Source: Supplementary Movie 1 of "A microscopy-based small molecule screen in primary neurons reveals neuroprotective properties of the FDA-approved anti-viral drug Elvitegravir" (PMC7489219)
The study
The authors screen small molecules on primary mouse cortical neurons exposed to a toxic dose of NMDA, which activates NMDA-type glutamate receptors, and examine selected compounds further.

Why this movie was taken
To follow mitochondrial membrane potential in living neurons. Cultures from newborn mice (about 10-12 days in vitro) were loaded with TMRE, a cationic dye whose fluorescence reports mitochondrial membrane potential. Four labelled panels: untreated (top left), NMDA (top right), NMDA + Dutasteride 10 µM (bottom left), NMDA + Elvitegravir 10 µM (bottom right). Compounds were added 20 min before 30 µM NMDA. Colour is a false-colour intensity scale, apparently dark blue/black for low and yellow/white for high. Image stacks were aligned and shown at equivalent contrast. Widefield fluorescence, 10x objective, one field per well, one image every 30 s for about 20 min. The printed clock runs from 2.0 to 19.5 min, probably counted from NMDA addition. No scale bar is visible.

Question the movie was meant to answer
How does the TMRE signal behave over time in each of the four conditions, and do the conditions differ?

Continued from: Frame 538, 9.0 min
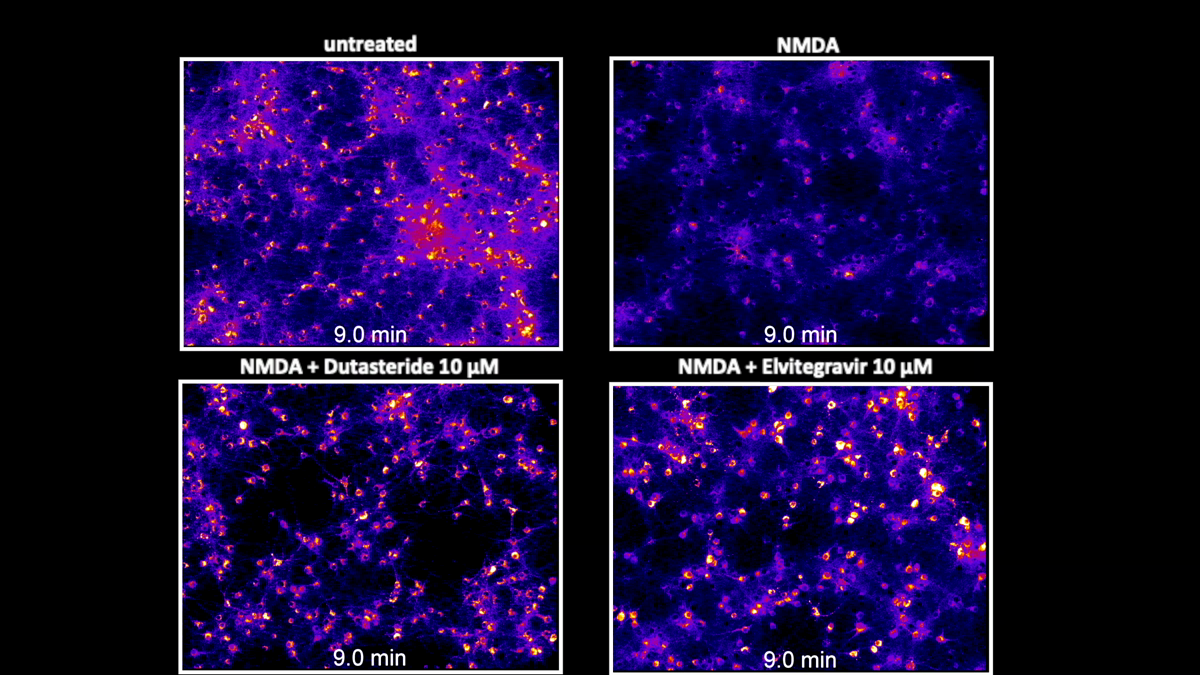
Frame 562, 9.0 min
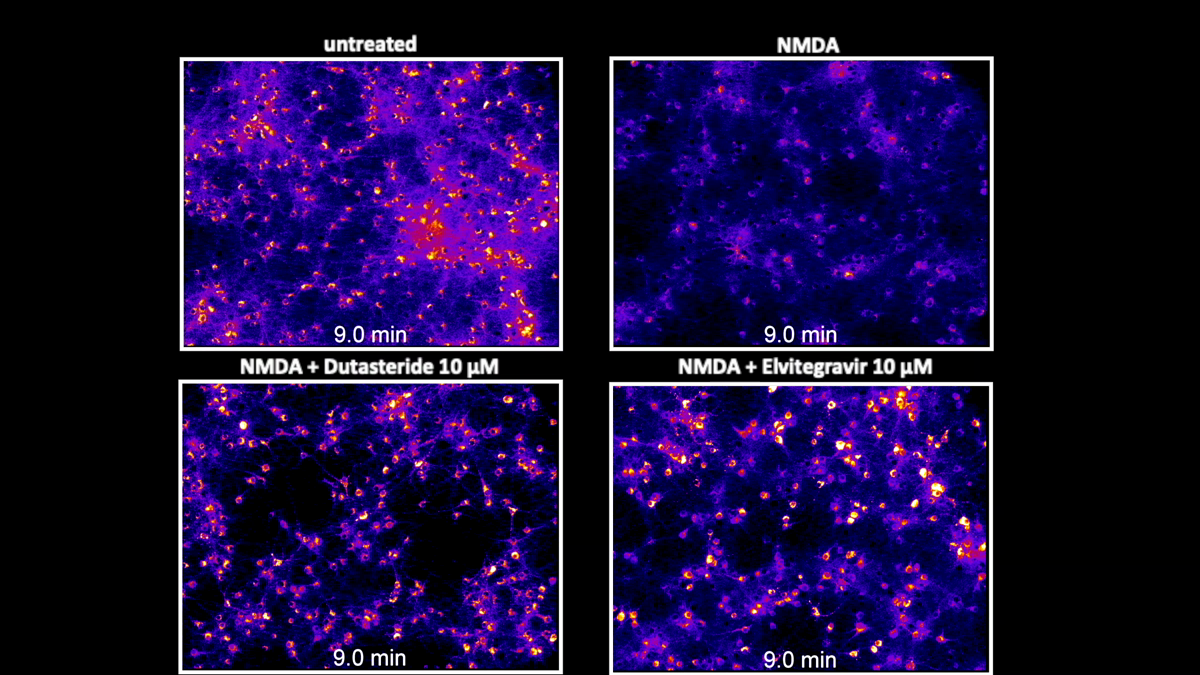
The neurons show no change here: the clock still reads 9.0 min and every soma and neurite matches in all four wells, so this is most likely the same acquired image held on screen. The slow loss in NMDA alone has therefore not stopped, and the brightest elvitegravir-treated somata have not been shown to stay bright any longer.

The held image does qualify the reading of dutasteride. Most somata there keep dye in rings or caps around dark nuclei, so their mitochondria still appear charged, but a few are dimmer and more evenly filled, and one is bright throughout. Several processes carry dye as a row of dots, which could be separate polarised mitochondria in thin neurites or early beading, a swelling response that NMDA causes in other neuronal cultures. Dutasteride-treated neurons thus hold their signal as a population, without proof that every cell is spared or that NMDA receptors are silent.

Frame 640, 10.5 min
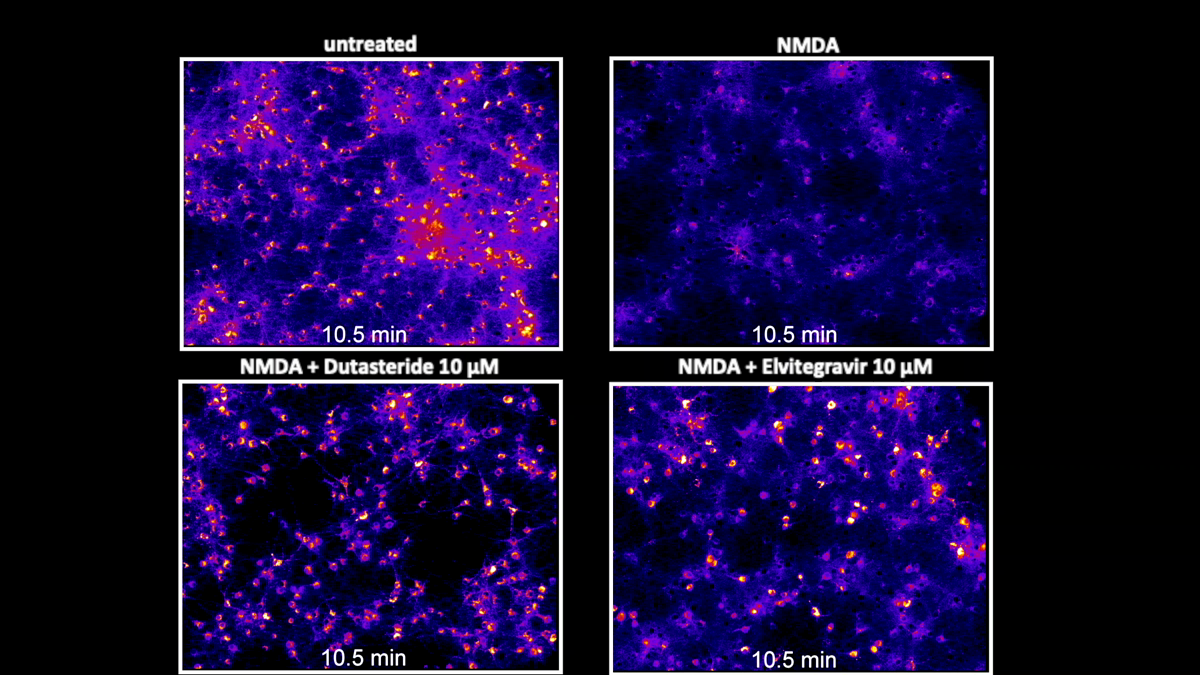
Neurons given NMDA plus elvitegravir now enter a broader decline: over these 90 s about seven in ten somata dim, step by step, along with the mesh around them, and half are below half their starting signal. This is the fading expected if they were depolarising, so their earlier brightening was a transient stage rather than lasting hyperpolarisation. Dark nuclei become clear again in some clusters as the signal drops. Very few places are bright enough to saturate the display, so this is better explained by dye leaving the nucleus and cytosol. Other somata remain very bright, so loss is still staggered.

More small dark spots now stand out against the haze, as in NMDA alone. These are probably nuclei or cell bodies that have lost their surrounding dye.

Neurons given NMDA alone lose several of their last bright crescents, with no recovery. Untreated neurons hold steady. Dutasteride-treated neurons now shift in about a third of cells, twice as many dimming as brightening, mostly by becoming dim, rounded and evenly filled. A few have lost half their signal, so loss is under way there too, well behind elvitegravir.

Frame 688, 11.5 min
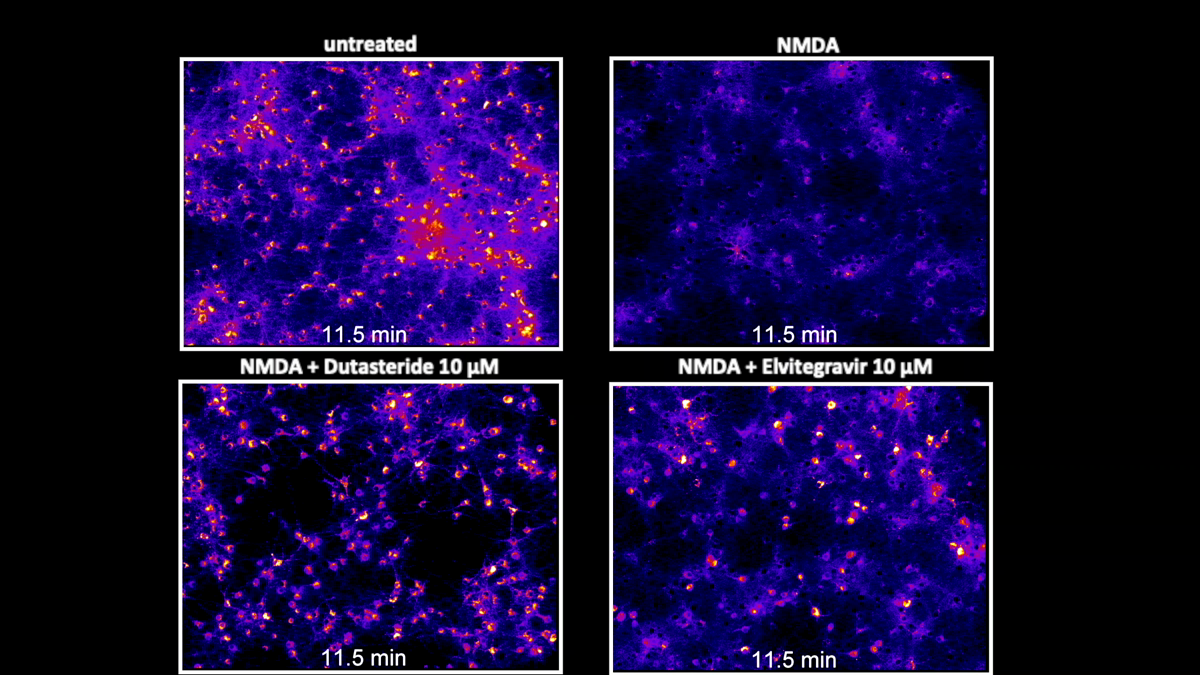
Neurons given NMDA plus elvitegravir keep losing mitochondrial dye, and the decline now includes many cells that had stayed bright longest. Strong somata in the large clusters fade over both 30 s steps, leaving weaker rings or dim, fairly even bodies, while a scattered minority remains intensely bright beside fading neighbours. Fading cells lose a similar fraction each step, about a seventh, whatever their brightness. Such a common rate suggests that escape of freed dye across the plasma membrane sets the pace. Gradual fading therefore does not show that depolarisation itself is gradual; abrupt pore opening could look the same. The persistent bright cells may have lower ion load or more respiratory reserve, or may simply not have reached this stage yet.

Neurons given NMDA alone drop only slightly further, near a floor of faint signal. Untreated neurons hold steady. Dutasteride-treated neurons keep losing cells to the dim, filled state: about a quarter dim over this minute while one in eight brightens, and one in ten is now below half its start. Elvitegravir's delay is running out, and dutasteride's is starting to.

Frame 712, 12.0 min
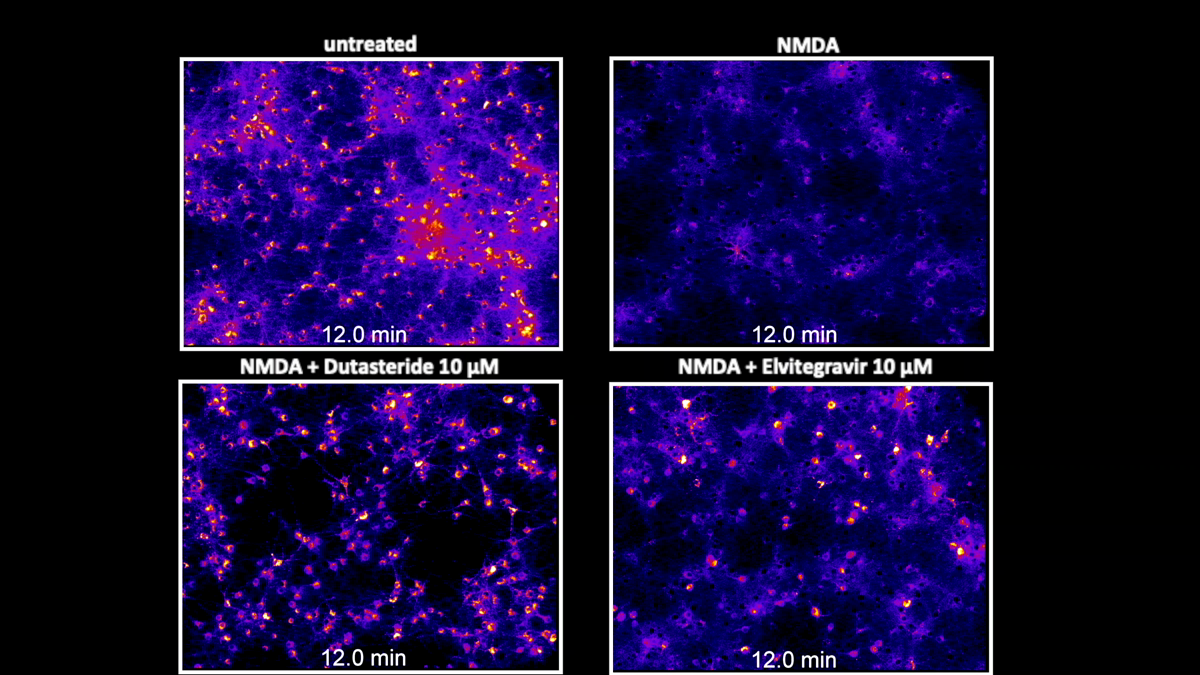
Neurons given NMDA plus elvitegravir keep discharging one by one, at the rate already seen. In this 30 s step about a quarter of somata fall further. The fastest, a filled soma that had already been dimming for a minute, loses two fifths of its signal. An isolated soma with a bright cap starts to fade, keeps a weaker cap, and shows more signal around its nucleus. No cell drops abruptly to the floor. A cap that weakens while the rest of the soma fills fits mitochondria releasing dye first and the cell losing it afterwards; pore opening or failing respiration could cause the release, and TMRE cannot tell these apart. A small minority still holds intense caps or rings.

Neurons given NMDA alone stay near their floor. One star-shaped cell there keeps faint dye in radiating processes; it may be a glial cell with less NMDA receptor input, but nothing here identifies it.

Untreated neurons show no clear change, so the losses are not general to the cultures. Dutasteride-treated neurons lose a little more, with nearly a fifth dimming in this step.

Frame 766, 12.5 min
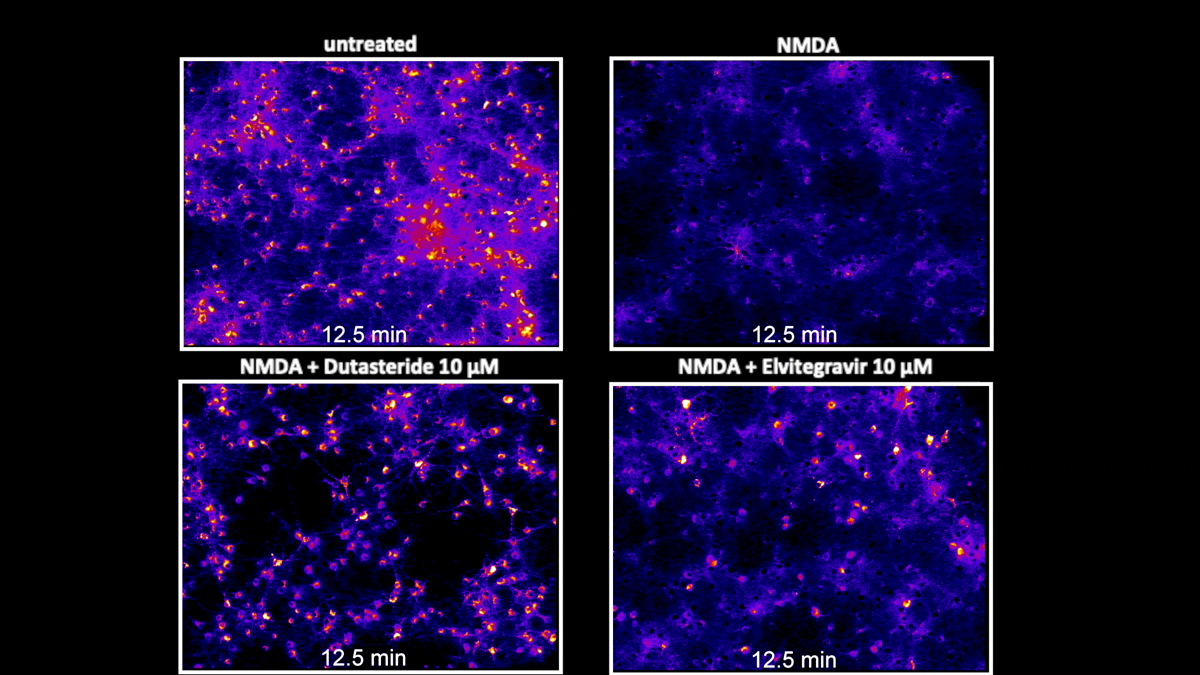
Neurons given NMDA plus elvitegravir lose more mitochondrial charge. Fewer somata fall than in the last step because fewer still hold dye; those that do lose about the same fraction, a seventh. Several bright rings weaken, while a scattered minority keeps intense caps or rings. Two or three somata brighten slightly, so a few cells may still be entering the transient bright stage while others have passed it, although a small focus change could do the same. Neurons in one well thus remain out of step, as expected if each fails when its own ion load exceeds its reserve.

Dutasteride-treated neurons continue their own slow loss: about one soma in six dims in these 30 s, mainly cells that are already dim and filled, while rings, caps and dotted processes persist in most others. About one in six is now below half its starting signal. Untreated neurons hold steady. Neurons given NMDA alone stay near their floor, and the star-shaped cell retains its faint dye.

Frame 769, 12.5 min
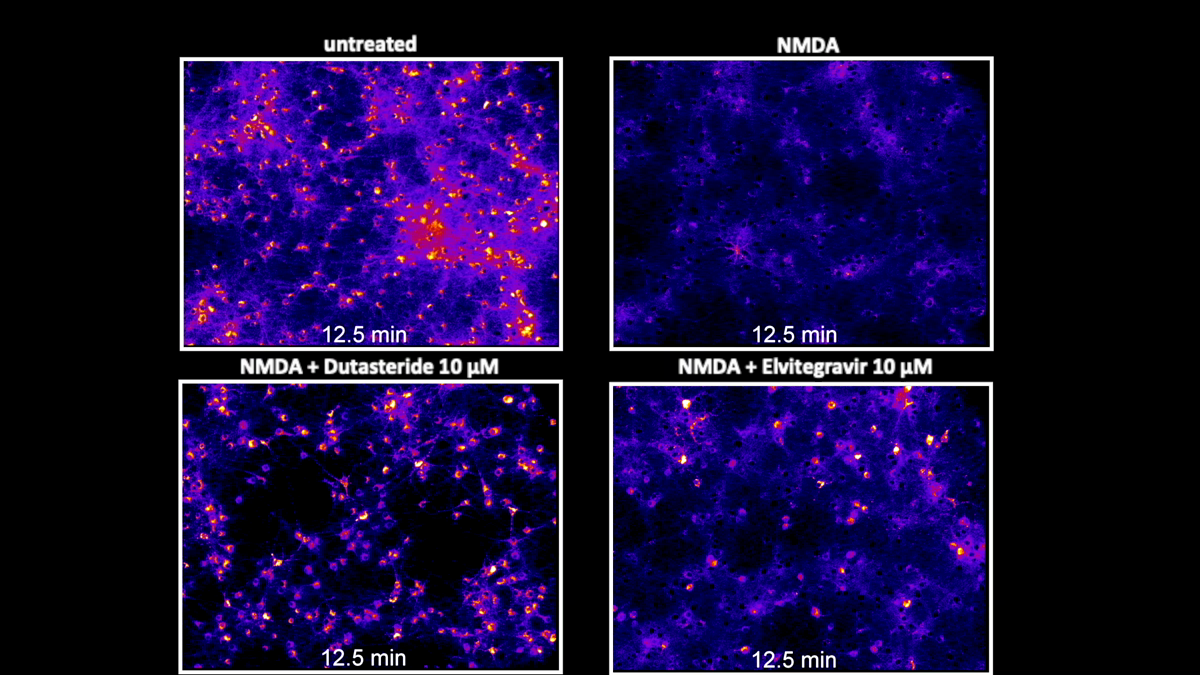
The neurons show no change here: the clock still reads 12.5 min and the somata and processes match in all four wells, so this is most likely the same acquired image held on screen. The pause says nothing about whether the losses with elvitegravir are slowing or whether NMDA alone has reached a true floor.

The held image does show that elvitegravir-treated neurons sit in several states at once: a few intense caps or rings, some round, evenly filled somata of middling signal, and many dark spots against the haze. Individual cells followed up to this point pass through these states in that order: a ring brightens, the nucleus fills, the body fades, and a dark spot remains. Dye held in mitochondria, then spread through the cell body, then lost across a depolarised plasma membrane would produce this. Dutasteride-treated neurons show the same filled, dim bodies in a minority of cells, so they probably fail by the same route; most keep a ring or cap, so most of their mitochondria still appear charged.

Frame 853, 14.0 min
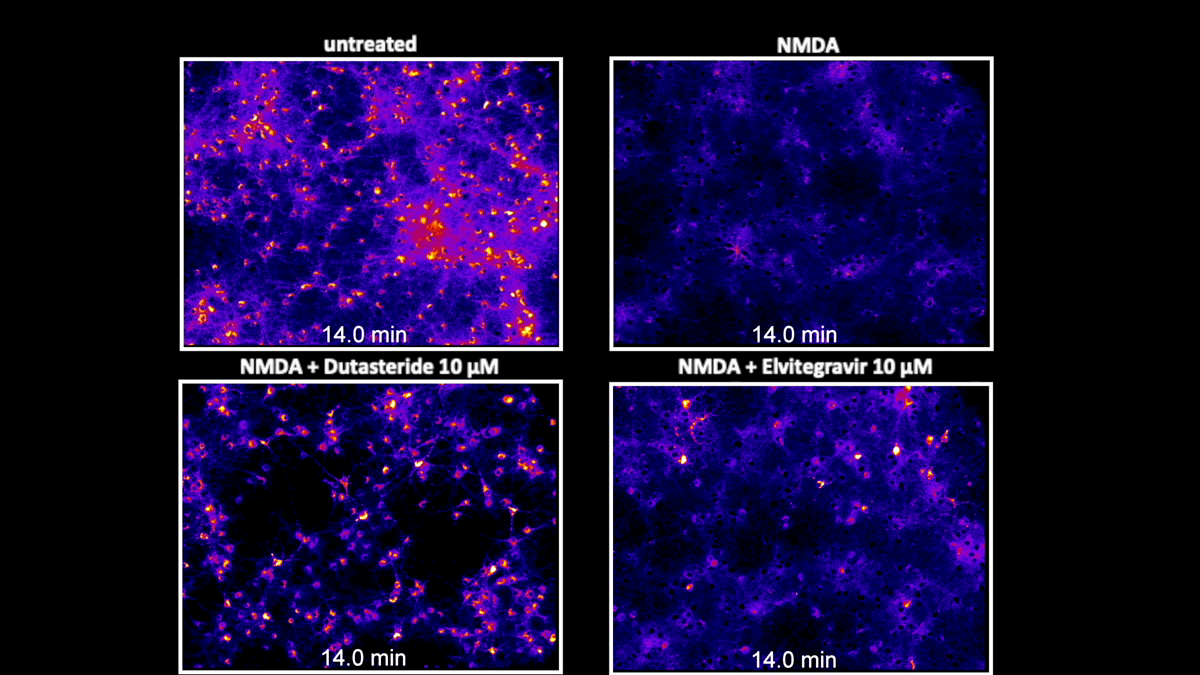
Neurons given NMDA plus elvitegravir move closer to the discharged state of NMDA alone. Over these 90 s, most remaining bright rings and caps weaken, including a strong soma in the dense cluster at the field edge, and many round, evenly filled somata fade almost to background as more dark spots appear; nine in ten somata are now below half their start. That fits the filled state being a late stage, in which dye freed from mitochondria leaks out across a depolarised plasma membrane. A few cells resist, and one or two brighten while their neighbours fade, so cells still pass through these stages out of step.

Dutasteride-treated neurons speed up their loss: about two in five dim over this interval and a quarter are now below half their start. Somata that were already dim and rounded fade further and lose their outlines, in the loose group between the cell-poor gaps and also elsewhere in the field. Most others keep rings or caps, so protection is strong but incomplete.

Untreated neurons hold steady, and neurons given NMDA alone stay near their floor.

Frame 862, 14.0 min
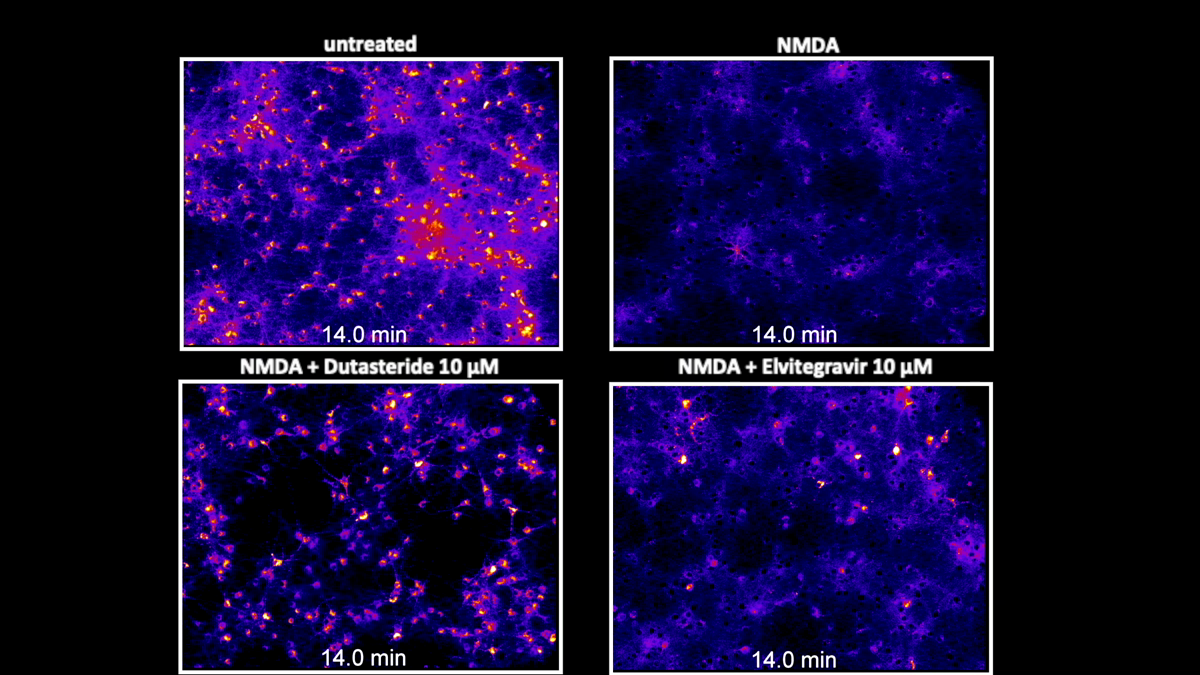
The neurons show no change here: the clock still reads 14.0 min and somata and processes match in all four wells, so this is most likely the same acquired image held on screen. It cannot show whether the loss with dutasteride is continuing.

The held image does qualify that loss. Several faded, rounded somata in the loose group between the cell-poor gaps still carry a weak rim of dye around a darker centre, so their mitochondria may be only partly depolarised. Others look evenly filled and have probably lost more potential. Nearby neurons keep strong caps and dotted processes, so cells a few diameters apart differ, as they did with elvitegravir.

Few dark spots mark emptied cells with dutasteride, but this says little about their charge: the sparse culture has little surrounding haze against which an emptied cell would stand out. The persisting rings and caps are the better evidence that mitochondria remain polarised.

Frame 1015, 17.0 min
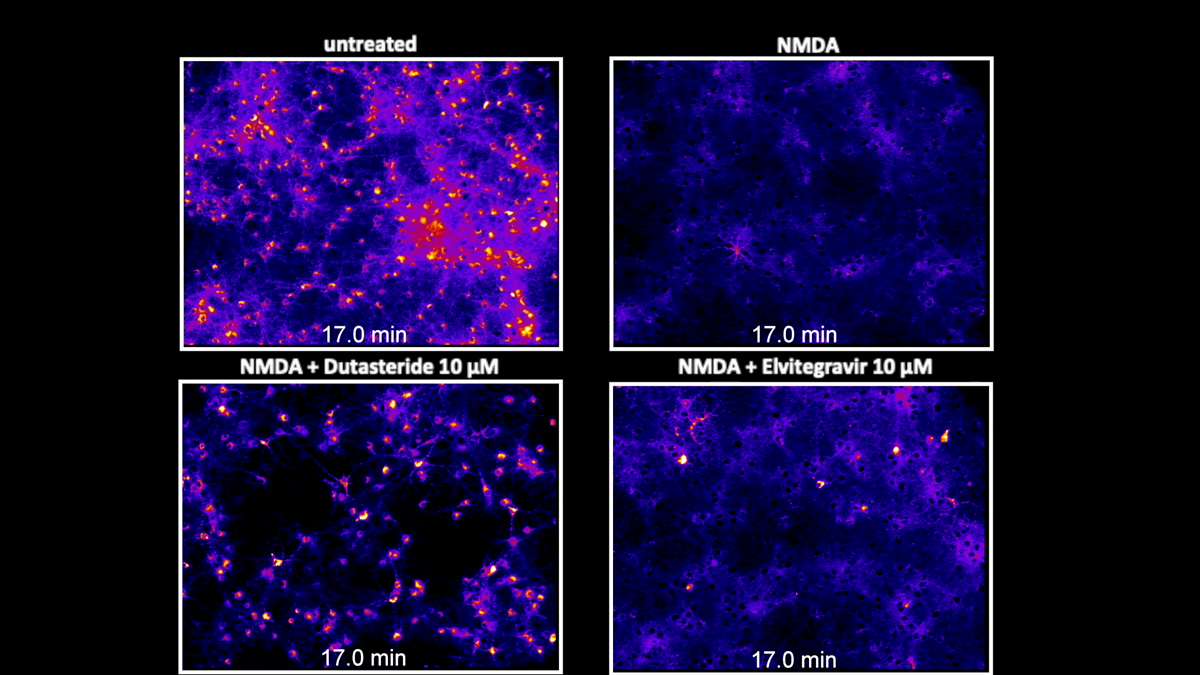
Neurons given NMDA plus dutasteride keep losing mitochondrial dye, and nearly half are now below half their starting signal. Over these three minutes more than half of the somata dim: the rounded cells between the cell-poor gaps fade almost to background, and similar cells near the lower edge and in clusters follow. The weak rims at 14 min were therefore probably a stage of progressive depolarisation, not a stable partial charge. Other neurons keep strong rings or caps, and about one in eight brightens; since brightening has come before loss in both drug-treated wells, it does not by itself mean better protection. Dutasteride is therefore also delaying failure in many cells.

Neurons given elvitegravir lose most remaining bright and evenly filled somata, leaving a faint mesh, dark spots and about a dozen strong cells. One group of dye-rich processes persists; its cell type is unclear.

Neurons given NMDA alone stay near their floor. Untreated neurons keep their somatic signal, although their haze is slightly higher and their rings softer than at the start, making bleaching a poor explanation for the losses.

